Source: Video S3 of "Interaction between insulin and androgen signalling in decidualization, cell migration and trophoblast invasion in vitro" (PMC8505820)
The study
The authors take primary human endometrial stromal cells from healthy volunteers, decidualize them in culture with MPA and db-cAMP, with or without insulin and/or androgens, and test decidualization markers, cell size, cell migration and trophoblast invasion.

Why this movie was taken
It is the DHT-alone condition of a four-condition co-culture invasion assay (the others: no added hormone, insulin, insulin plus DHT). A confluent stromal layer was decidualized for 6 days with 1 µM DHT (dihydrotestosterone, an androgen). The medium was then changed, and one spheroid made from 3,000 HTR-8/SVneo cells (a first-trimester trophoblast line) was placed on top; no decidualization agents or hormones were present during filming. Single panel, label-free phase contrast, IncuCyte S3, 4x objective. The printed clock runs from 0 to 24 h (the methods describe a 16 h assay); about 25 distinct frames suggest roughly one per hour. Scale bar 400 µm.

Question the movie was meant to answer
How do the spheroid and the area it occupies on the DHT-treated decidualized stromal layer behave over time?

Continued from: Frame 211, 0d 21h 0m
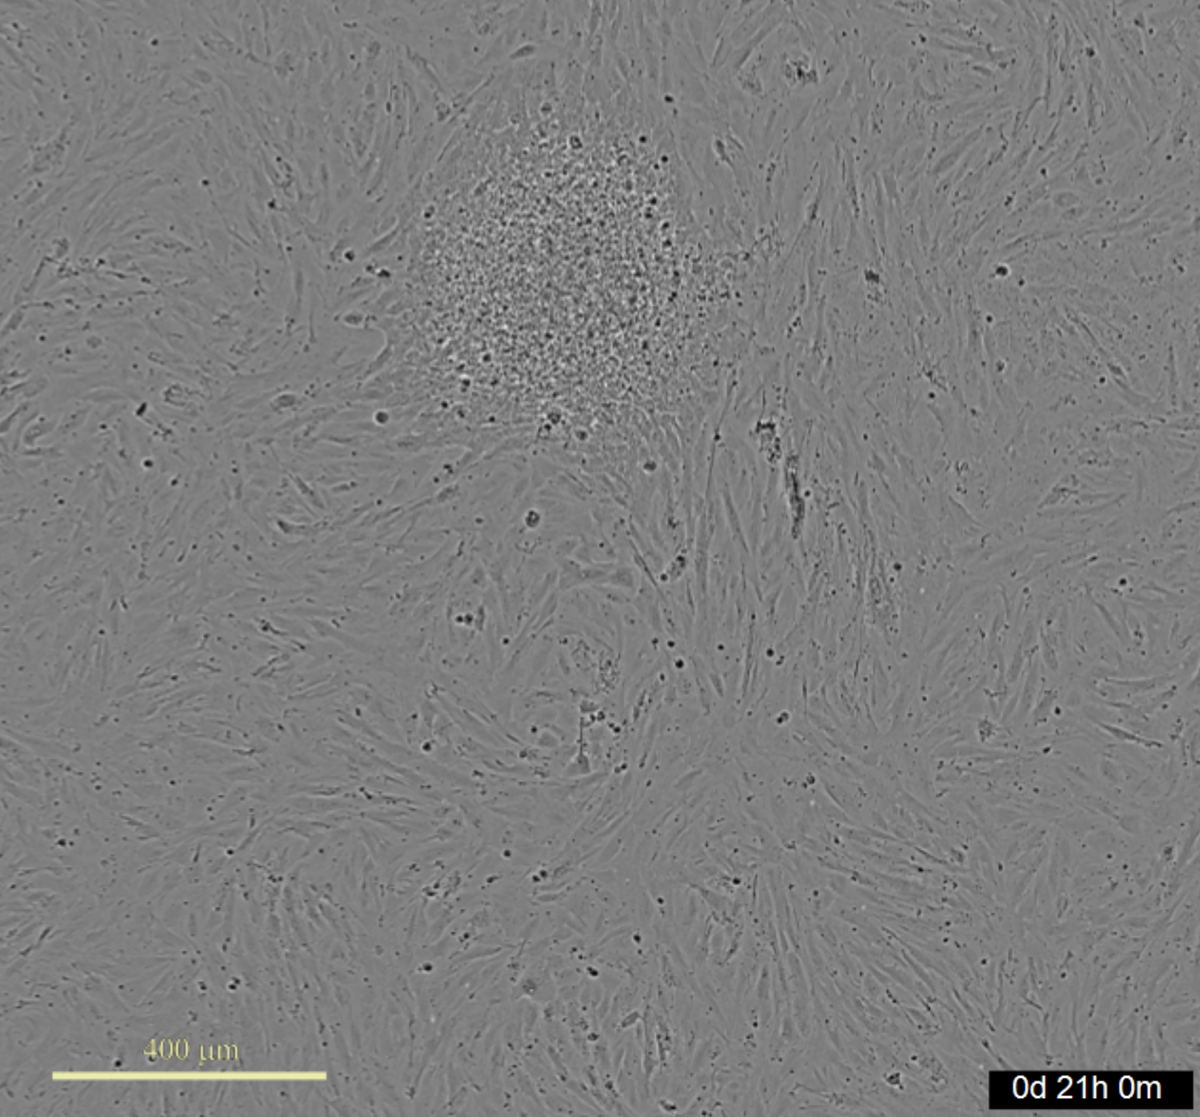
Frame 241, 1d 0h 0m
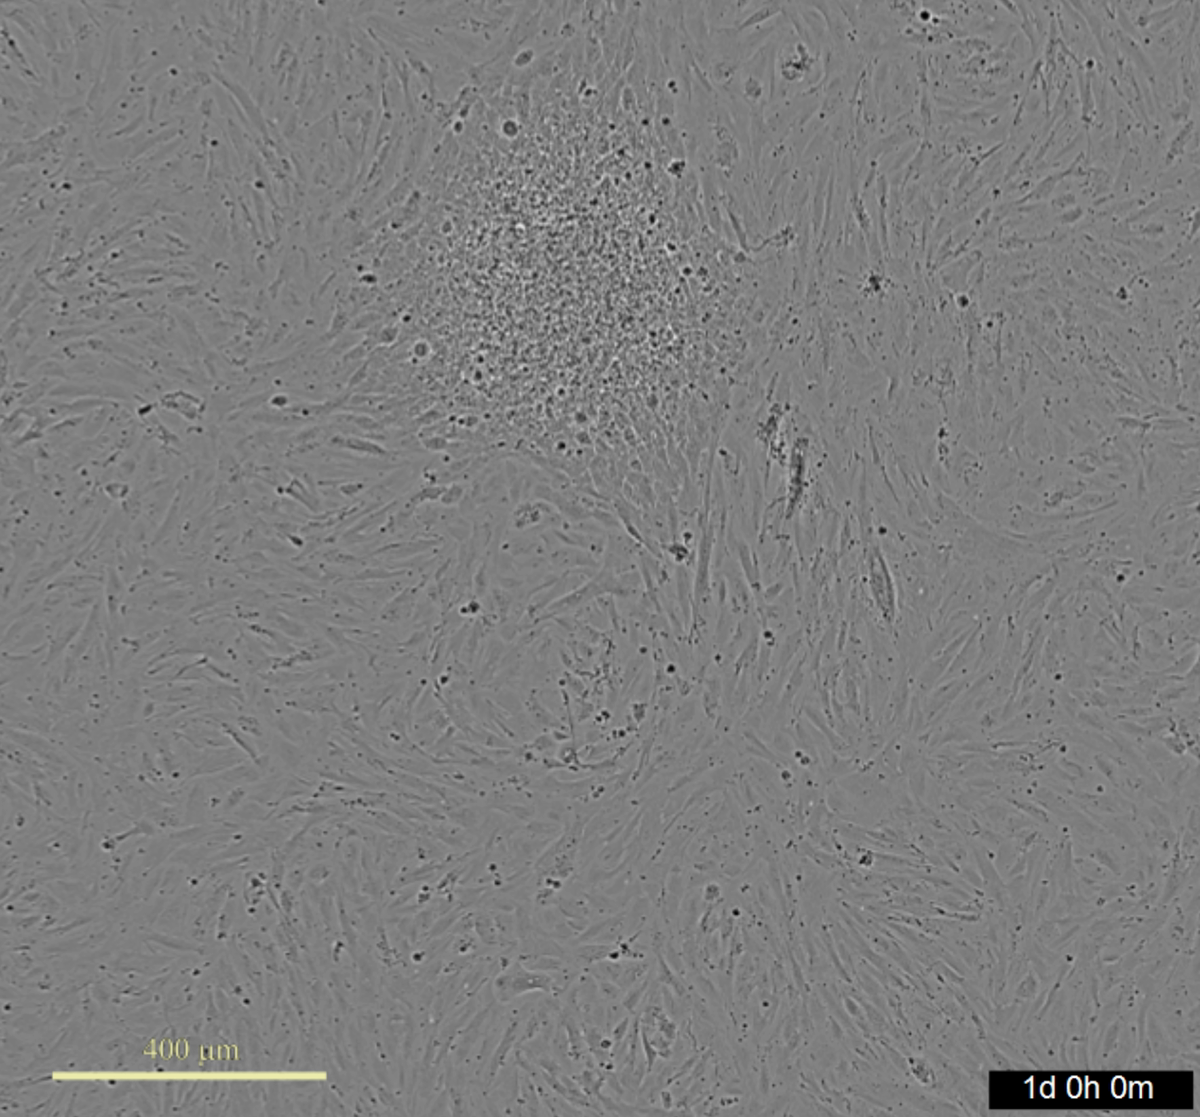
The trophoblasts are still moving out onto the stroma at 24 h, now as a loose, thin margin fed by a granular centre. The mound widens only another 20–30 µm or so, to roughly 480–500 µm, about twice the anchored spheroid, with diffuse flanks that make any width approximate. It is now longer than wide, about 600 µm along the stromal grain. The lower-right front advances most, perhaps 30–50 µm toward a dark clump of cells, and the upper front follows with about 30 µm. The lower-right mesh resolves into a network of slender cell outlines, so individual trophoblasts have probably flattened while keeping some contacts. Beside it, the front barely crosses arching stromal cells, again suggesting that alignment channels advance.

The smooth bay on the left flank is gone: its curved edge disappears by 22 h, and fine cell outlines lie across it by 23–24 h, so any bare patch there was brief. The rounded cell below the mound pales and loses its compact outline by 24 h, perhaps flattening or breaking up.

No lasting stromal gap has opened, so the larger footprint records spreading, not proven invasion. Whether earlier DHT exposure altered it requires the other conditions and replicates.

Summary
This culture models the embryo–uterus interface: HTR-8/SVneo trophoblasts must adhere to a decidualized stromal layer, release one another and crawl outward, while stromal cells may guide, resist or yield. From 0 to 3 h the trophoblasts stayed a cohesive ball, about 220–240 µm across, displaced by about 740, 390 and 230 µm in successive hours, too fast for crawling and probably by passive transport. From 3 h on the spheroid held its place to within about 20 µm, consistent with anchorage, and by 6 h fine projections roughened its rim. Clear outgrowth appeared by 8 h, first along the stromal grain. From 9 to 13 h rim cells apparently flattened, cell bodies filled in behind protrusions, and the base widened to about 395 µm. By 15 h the dense core had blended into a broad mound, probably as interior cells moved down and outward. Spreading then slowed in width but continued to 24 h, mainly at the top and lower right, where it ran along the grain and ended as a loose network of slender cells. No lasting gap opened in the stroma.

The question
The movie answers the descriptive question fairly clearly. After a mobile, non-spreading phase (0–3 h) and arrest, the footprint grew from about 6–7 h to the end: about 0.04–0.05 mm² at 3 h, 0.1 at 11 h, 0.14 at 15 h, 0.17 at 18 h and 0.2 at 24 h, a four- to fivefold rise, approximate because the late margin is diffuse. It answers only partly as an invasion assay, because phase contrast cannot separate crawling over stroma from entering it. It cannot show a DHT effect alone. Beside the three companion movies, measured the same way, this well resembles the hormone-free one: both had footprints near 0.14 mm² at 12 h and 0.20–0.24 at 24 h. The two insulin-treated wells lagged, at about 0.08–0.09 and 0.14–0.16. With one well each, this suggests that insulin rather than DHT goes with delay, but does not establish it.

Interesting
Stromal alignment may steer trophoblasts. By 9 h the front had gone farthest in the directions where stromal cells pointed outward from the spheroid (rank correlation 0.85 over twelve directions around this one spheroid). By 13 h and later that relation was weak, though the thin late margin is poorly detected. Contact guidance is moderately likely for the first outgrowth; aligned matrix or uneven initial contact could contribute. Test it with labelled trophoblasts on aligned versus disordered stroma, tracking both cell types.

A smooth strip lay under the slow lower edge by 11–12 h, became a sharp pocket holding rounded bodies at 13 h and was gone by 14 h; a smooth bay on the left flank grew until 21 h and was then covered. Decidualizing stromal cells are known to be motile and invasive themselves [PMC3549986], so they may have retracted or been pushed, but flattened cells or trapped dying cells are equally plausible; confidence is low. Differently labelled cells, a death dye and confocal z-stacks at short intervals could decide.

Spreading began some hours after the spheroid stopped, so adhesion and release of cohesion may be separate steps. The companion wells support this: all four spheroids stopped within about 3 h, yet clear outgrowth came at about 7–8 h without insulin and nearer 11–12 h with it. The cause is a guess. Gentle washes at set times, integrin blockade and E-cadherin imaging would test whether prior hormones alter either step.

